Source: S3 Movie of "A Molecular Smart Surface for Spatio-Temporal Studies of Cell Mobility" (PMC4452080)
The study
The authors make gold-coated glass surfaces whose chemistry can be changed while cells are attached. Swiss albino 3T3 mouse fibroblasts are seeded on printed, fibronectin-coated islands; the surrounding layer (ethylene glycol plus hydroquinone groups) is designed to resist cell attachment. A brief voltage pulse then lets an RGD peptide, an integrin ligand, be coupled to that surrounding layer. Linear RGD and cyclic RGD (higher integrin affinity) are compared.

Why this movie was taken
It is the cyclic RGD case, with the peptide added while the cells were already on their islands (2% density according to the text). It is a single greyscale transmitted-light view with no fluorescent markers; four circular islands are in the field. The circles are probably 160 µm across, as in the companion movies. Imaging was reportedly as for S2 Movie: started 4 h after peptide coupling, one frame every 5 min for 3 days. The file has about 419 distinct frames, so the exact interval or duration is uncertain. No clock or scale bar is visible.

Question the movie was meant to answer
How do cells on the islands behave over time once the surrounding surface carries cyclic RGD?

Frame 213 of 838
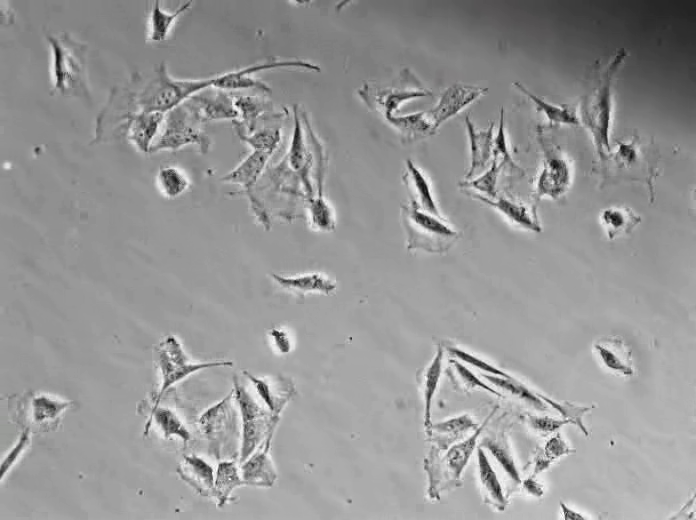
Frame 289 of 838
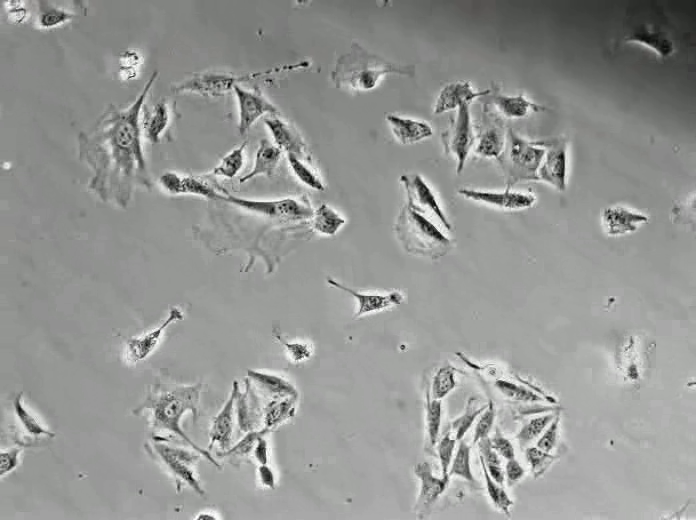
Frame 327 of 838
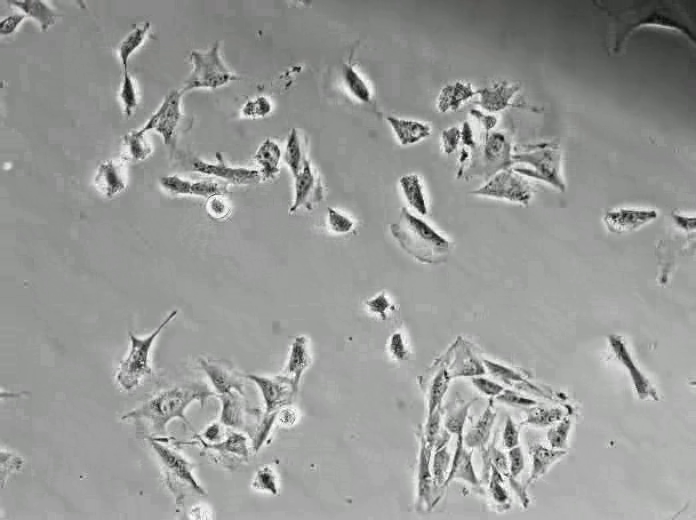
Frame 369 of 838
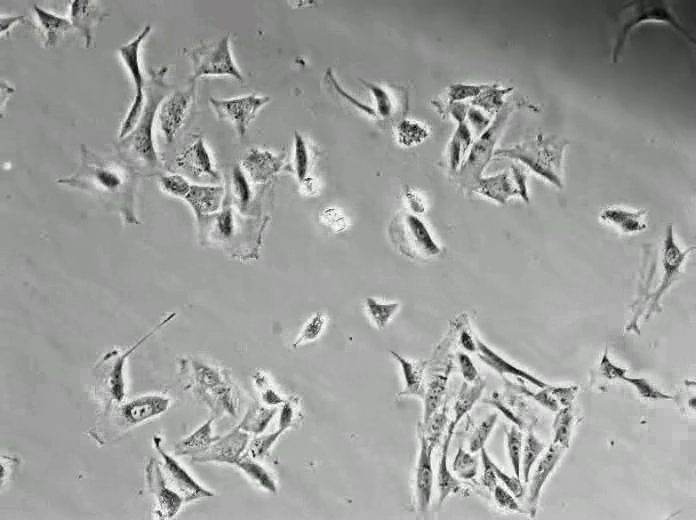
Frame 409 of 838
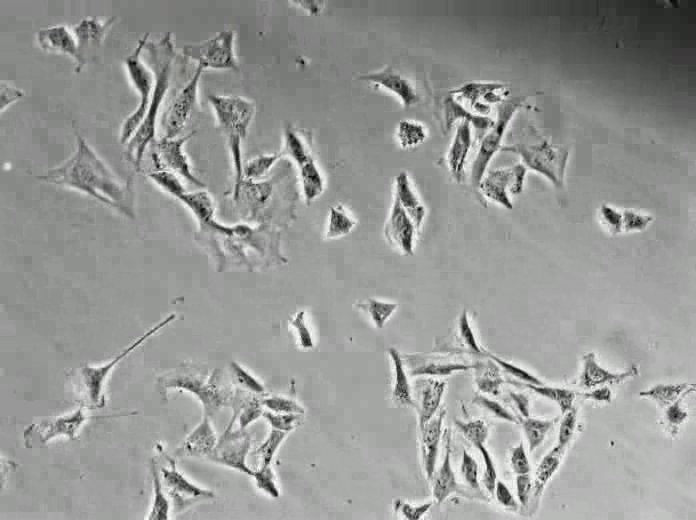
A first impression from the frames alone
Some cells on open RGD ground hardly move: they divide in place and their daughters stay small and undivided for hundreds of frames. Most attention went to cells that crawl, but two units behave oppositely. The right-hand single keeps nearly the same site from about frame 168, rounds near 359, gives an abutting pair near 369 and is still a compact unit there at the end. The teardrop cell divides around 369-383. Its daughters sit together until about 741, and one still occupies the site at 837. In the sampled frames neither pair clearly divides again over more than 450 file frames (about 19 h at 5 min per distinct frame, about twice that if the file spans 3 days). Neighbours crawl long distances with free ground available to both. This suggests two coexisting states, motile and settled, probably linked to cell-cycle exit, small size or over-strong adhesion. Identity over such a long span is inferred from constant position.

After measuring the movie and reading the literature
A few cells stay put after dividing
On a sticky surface where most fibroblasts crawl, two cells divided on the spot and 3 of their 4 daughters stayed there, apparently undivided, to the end of the film; they look like the slow end of one continuous range of motility, and the cause was not tested.

What is not known comes first: no cell-cycle or adhesion marker exists here, there is one movie per ligand, and the clock is ambiguous, so neither cell-cycle exit nor over-strong adhesion could be tested.

What is seen is real. Two cells on open cyclic RGD ground divided in place. The right-hand cell settled by f161-169, split by f355, and its pair is still there at f837; one unbroken track follows the site from f167 with the smallest displacement of 16 tracks. The teardrop cell split at f371-379; one daughter walked off after about f731 and the other ended within about 5 px of its mother's site. So 3 of 4 daughters stayed, and none of 4 was seen to redivide. A dust spot rules out drift.

The two-state idea did not hold up. Motility in 62-70 verified tracks is best described by one continuous population in 3 of 3 windows, with the right-hand daughters usually, not always, in the slowest tenth. Individual slowness does persist (Spearman 0.39-0.46), which favours lasting differences between cells, but similar values occur in 2 of 3 windows on linear RGD. Both settled mothers divided, and 1 of 4 daughters later moved.

Not redividing is weak evidence of arrest. The span is 19-20 h or 38-40 h depending on the clock. The film's second half also looks bad for mitosis: hand-picked round events lasted a median of 44 file frames after f539 (n=18) against 18 before f400 (n=13), and several long ones flattened without a clear split. These picks are not a rate, and short late events and one failed early division also occur.

Slow cells are commoner here than on linear RGD: 27 of 191 track-windows wandered less than 3 um, against 4 of 190 in S2 at matched resolution. These counts reuse cells and include island cells, and S2 is denser. The direction fits the paper's statement that cells seeded on cyclic RGD rarely migrate. The paper, however, calls cells released onto cyclic RGD very motile and plots only means for 10-12 cells. Its controls stay on their islands.

The nearest known work is the source paper itself; similarity of sister cells is also known. What remains new is small: two lineages that contradict a uniform fast "memory" on released cells. More cyclic RGD movies with adhesion staining and a cycle reporter would decide.

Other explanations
1. Two discrete states with cell-cycle exit (about 15%). For: persistent slowness; 3 of 4 daughters stay. Against: one-component fits; 1 of 4 daughters moved off at about f731; both mothers divided. The needed test (FUCCI, p27 or DNA synthesis) cannot be run here.
2. Field-wide decline late in the film as the sole cause (about 15%; likely contributor to non-division). For: longer rounding; field mean speed 6.8 falling to 4.5-4.9 um/h at 10 min per kept frame. Against: the right-hand mother was static from f169, before the change.
3. Local chemical patch or defect (about 5%). Untested; no surface map.
4. Drift, splicing or cell replacement (under 1%). Excluded for the right unit by its unbroken track and dust; the teardrop identity rests on closely spaced views.

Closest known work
NEAREST, opened: PMC4452080 (source). Same cells and ligand; slow cells on non-dynamic cyclic RGD; DNA synthesis rises with distance migrated. Left as new: individual cells on the dynamic cyclic surface that stay put through a division, against its description of such cells as very motile.
PMC9413677 (opened, passages): tracked human dermal fibroblasts; states that sister cells resemble each other in time to division and fate; diverse migration. Differs: no RGD surface, no settled pairs.
Not opened, openings of abstracts only: PMC8648726 (NIH 3T3 motility varies over the cell cycle), PMC3954836 (cyclic RGD on a photoactivatable surface, collective migration), PMC10359942 (nutrient-limited mothers give quiescent daughters). The search was small (5 queries).

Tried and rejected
Component tracking gave only 16 long tracks (at least one, A292, may be debris), too few for a shape test. Phase correlation gave 16 px shifts contradicted by dust. My first teardrop window was misplaced in y. Automatic bright-spot detection was mostly halo, so divisions were judged by eye and no division rate is claimed; S2 mitoses were not timed. The site-persistence map also marked colony sites and the stack in S3, not only the two units. Matching speeds to the paper's 3.1 um/h was dropped as evidence because it depends on the clock: at 5 min per kept frame right-unit values reach 4-9 um/h in several windows. Clock unresolved: even-numbered requests return the odd frame, so the undivided span is about 38-40 h at 5 min per file frame or 19-20 h at 5 min per kept frame; the latter is about one ordinary fibroblast cycle.

